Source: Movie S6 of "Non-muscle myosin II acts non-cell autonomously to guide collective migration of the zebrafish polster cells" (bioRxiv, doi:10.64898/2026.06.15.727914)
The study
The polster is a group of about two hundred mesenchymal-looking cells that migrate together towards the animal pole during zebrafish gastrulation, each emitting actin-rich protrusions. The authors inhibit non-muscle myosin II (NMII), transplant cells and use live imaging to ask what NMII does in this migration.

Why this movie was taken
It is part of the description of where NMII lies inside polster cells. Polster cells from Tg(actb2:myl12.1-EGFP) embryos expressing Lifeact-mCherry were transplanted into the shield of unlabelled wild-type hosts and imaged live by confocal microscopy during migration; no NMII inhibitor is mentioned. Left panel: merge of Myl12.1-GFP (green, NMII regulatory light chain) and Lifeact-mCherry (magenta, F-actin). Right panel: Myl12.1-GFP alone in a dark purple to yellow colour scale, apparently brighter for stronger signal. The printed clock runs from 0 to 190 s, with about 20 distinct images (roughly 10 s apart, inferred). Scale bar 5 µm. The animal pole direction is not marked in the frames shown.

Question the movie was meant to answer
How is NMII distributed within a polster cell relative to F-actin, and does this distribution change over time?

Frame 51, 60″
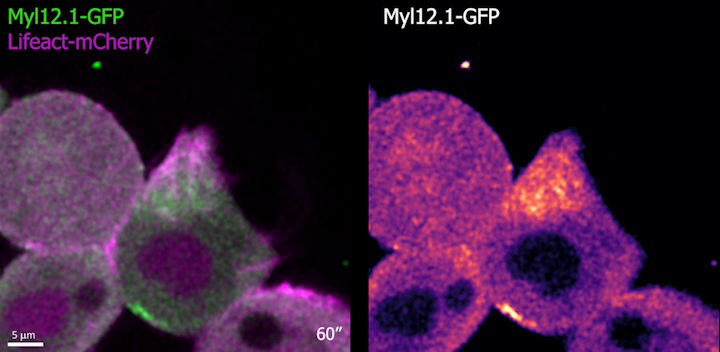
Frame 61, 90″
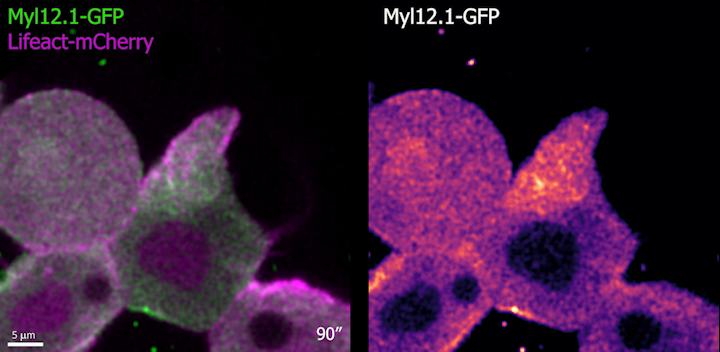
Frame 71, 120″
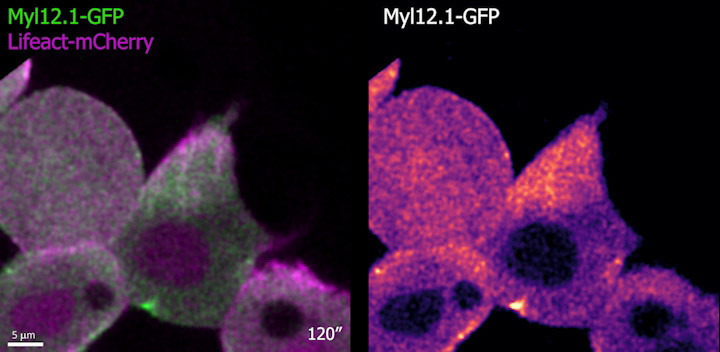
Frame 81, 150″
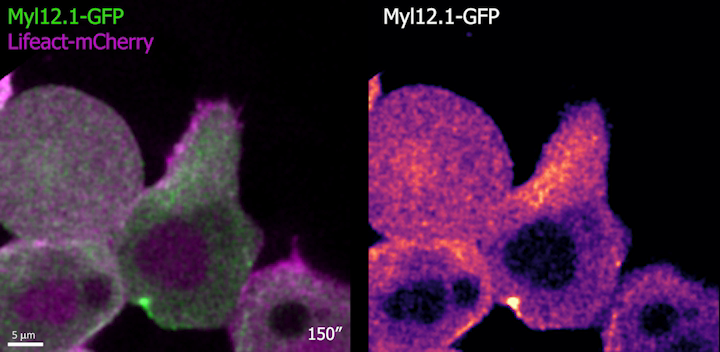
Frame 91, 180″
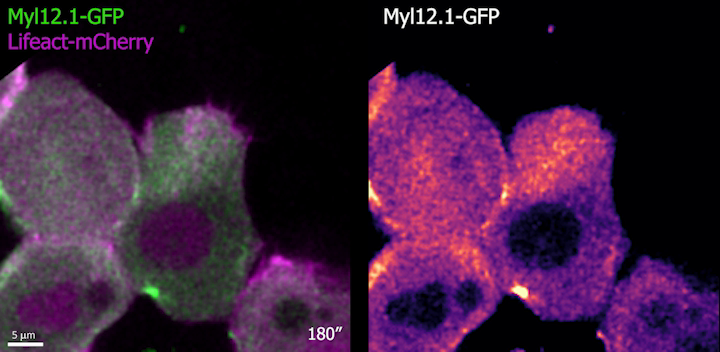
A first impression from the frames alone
A rear cortical NMII band condenses into a compact, long-lived clump at a cell-cell corner without a matching actin rise. The frames show small foci at 40 s, a band at 50-70 s, a single bright focus at 90 s, then a growing clump that stays at the corner from about 100 to 190 s. Lifeact shows no equally strong rise. The clump outlasts the band and is present both while the body is stationary (about 120-150 s) and while it advances (after 160 s), so its presence alone does not predict retraction. Known background: actomyosin can concentrate at the margins of contacts between progenitor cells. Inference: the first phase may be a contractile cortical pulse that collapses into a cluster held at the contact margin, a different state from the transient band.

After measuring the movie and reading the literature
Rear myosin band gives way to lasting clump
In one migrating zebrafish cell, the motor protein myosin II at the rear first appears as a short-lived band and then as a compact clump that brightens and lasts at least 100 seconds with only a faint rise in actin; a second cell also ends with such a clump, and a third keeps its band.

What cannot be tested comes first: this is apparently one confocal plane, with no z-stack, cadherin marker or force measurement, so whether band and clump are one structure, and whether the clump pulls, remain open.

Polster cells gather non-muscle myosin II (NMII) at the rear cortex, where the edge tends to retract faster (paper's Fig. 5C-F). Here one accumulation changes form. In Movie S6 the rear of the central cell is plain for 40 s. A cortical band 6.3 µm long then appears, strongest at 60 s. By 90 s it is a focus, which becomes a clump of about 3 µm present to the last image at 190 s. Cytosol and a neighbour stay steady, so gain or bleaching is not the cause.

Of three cells that could be followed, two end with a clump. Only S6 shows band first, then clump. In the lower-left cell of Movie S5, foci and a rear band become one clump lasting at least 40 s, but a focus was there before the band. The cell the authors marked in S5 keeps its band.

The first reading needs narrowing. The band does not simply condense: its signal falls 61% between 60 and 80 s, then rises about threefold (a lower bound, because of saturation). The clump sits 2-3 µm along the edge of a dark gap, not at the corner, until about 150-160 s. Hosts are unlabelled, so true contacts are invisible. Lifeact in the clump is about 0.9-1.3 times nearby cortex while NMII is 2.2-3.4 times; colour bleed accounts for part. "No matching actin rise" holds; "no actin" does not.

The link to retraction is mixed. The band phase shows no clear local speed difference, and for 40 s the clump's cortex does not advance. From 150 to 170 s cortex at the clump moves inward at about 0.11 µm/s while cortex 5-6 µm away is still; by 190 s the contrast has shrunk. This is one episode in one cell and cannot show cause.

The best account, by inference, is a contractile pulse that leaves a myosin-rich remnant. The nearest known work is on Xenopus actin asters, whose myosin outlasts actin; NMII foci also flow rearward in fly germ cells. A separate structure entering the plane, or an aggregate, is not excluded. The source paper reports rear accumulations but, in the passages and figure I read, not this time course; Fig. 5G shows this same cell and marks only the protrusion. What is left as new is modest: a time course, band-first in one cell.

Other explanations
1. Separate structures, the clump entering the focal plane (about 0.25): for, the dip at 80-90 s, and the S5 focus that predates its band; against, in S6 a focus sits within the fading band at every 10 s step. Needs a z-stack, not available.
2. Clump held at a cadherin contact margin, the reader's idea (about 0.1): for, it ends within about 1.2 µm of the gap apex and the S5 clump also lies near a corner; against, it stays 2-3 µm along the edge until about 150-160 s. Hosts are unlabelled, so true contacts are invisible. Needs a cadherin marker.
3. Aggregate, endosome, midbody remnant or engulfed green debris (about 0.15): for, round, saturated, actin-poor, green particles nearby, and an internal focus in S5 at 0 s; against, in S6 the band comes first and the object stays cortical.
4. Display, splice or bleaching artefact (<0.02): excluded by flat reference regions and regular frames.

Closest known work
Nearest opened: PMC6171965 (passages). Actin asters in Xenopus embryos last minutes; myosin II in their cores lags actin in assembly and loss; simulated asters leave small stable remnants that trap motors. Same: compact myosin focus, minute scale, myosin outlasting actin. Differs: mainly epithelial or cultured cortex, actin-rich, not a migrating cell's rear. PMC9473612 (passages): myosin II foci flow along the cortex of migrating fly germ cells, with strong rear contractility. Same: NMII foci moving rearward. Differs: no band-to-clump sequence in the passages. PMC3527222 (passages): commentary on punctuated contractions and flow. PMC2994655 (passages): zebrafish prechordal plate cells; no rear NMII clump found. PMC6718686, PMC8547955 (abstracts only): border-cell myosin. Left as new: only the band-then-clump time course and low Lifeact at the rear of polster cells (2 of 3 cells, 1 band-first).

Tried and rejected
Gain, bleaching, spliced or repeated frames: rejected. First segmentation lost the clump in several images through a distance filter and a check crashed; both redone. Colour bleed tested on green-only debris. Conserved collapse of the band: not supported (61% fall, regrowth). Formation at the visible corner: rejected for S6 before about 150 s. "Presence alone does not predict retraction": true at 110-150 s, but 150-170 s shows local inward movement. A general link to retraction is not established either: one episode, none in the band phase. Not run: cortex speed beside the S5 clump; rear speed against total clump signal (late saturation).

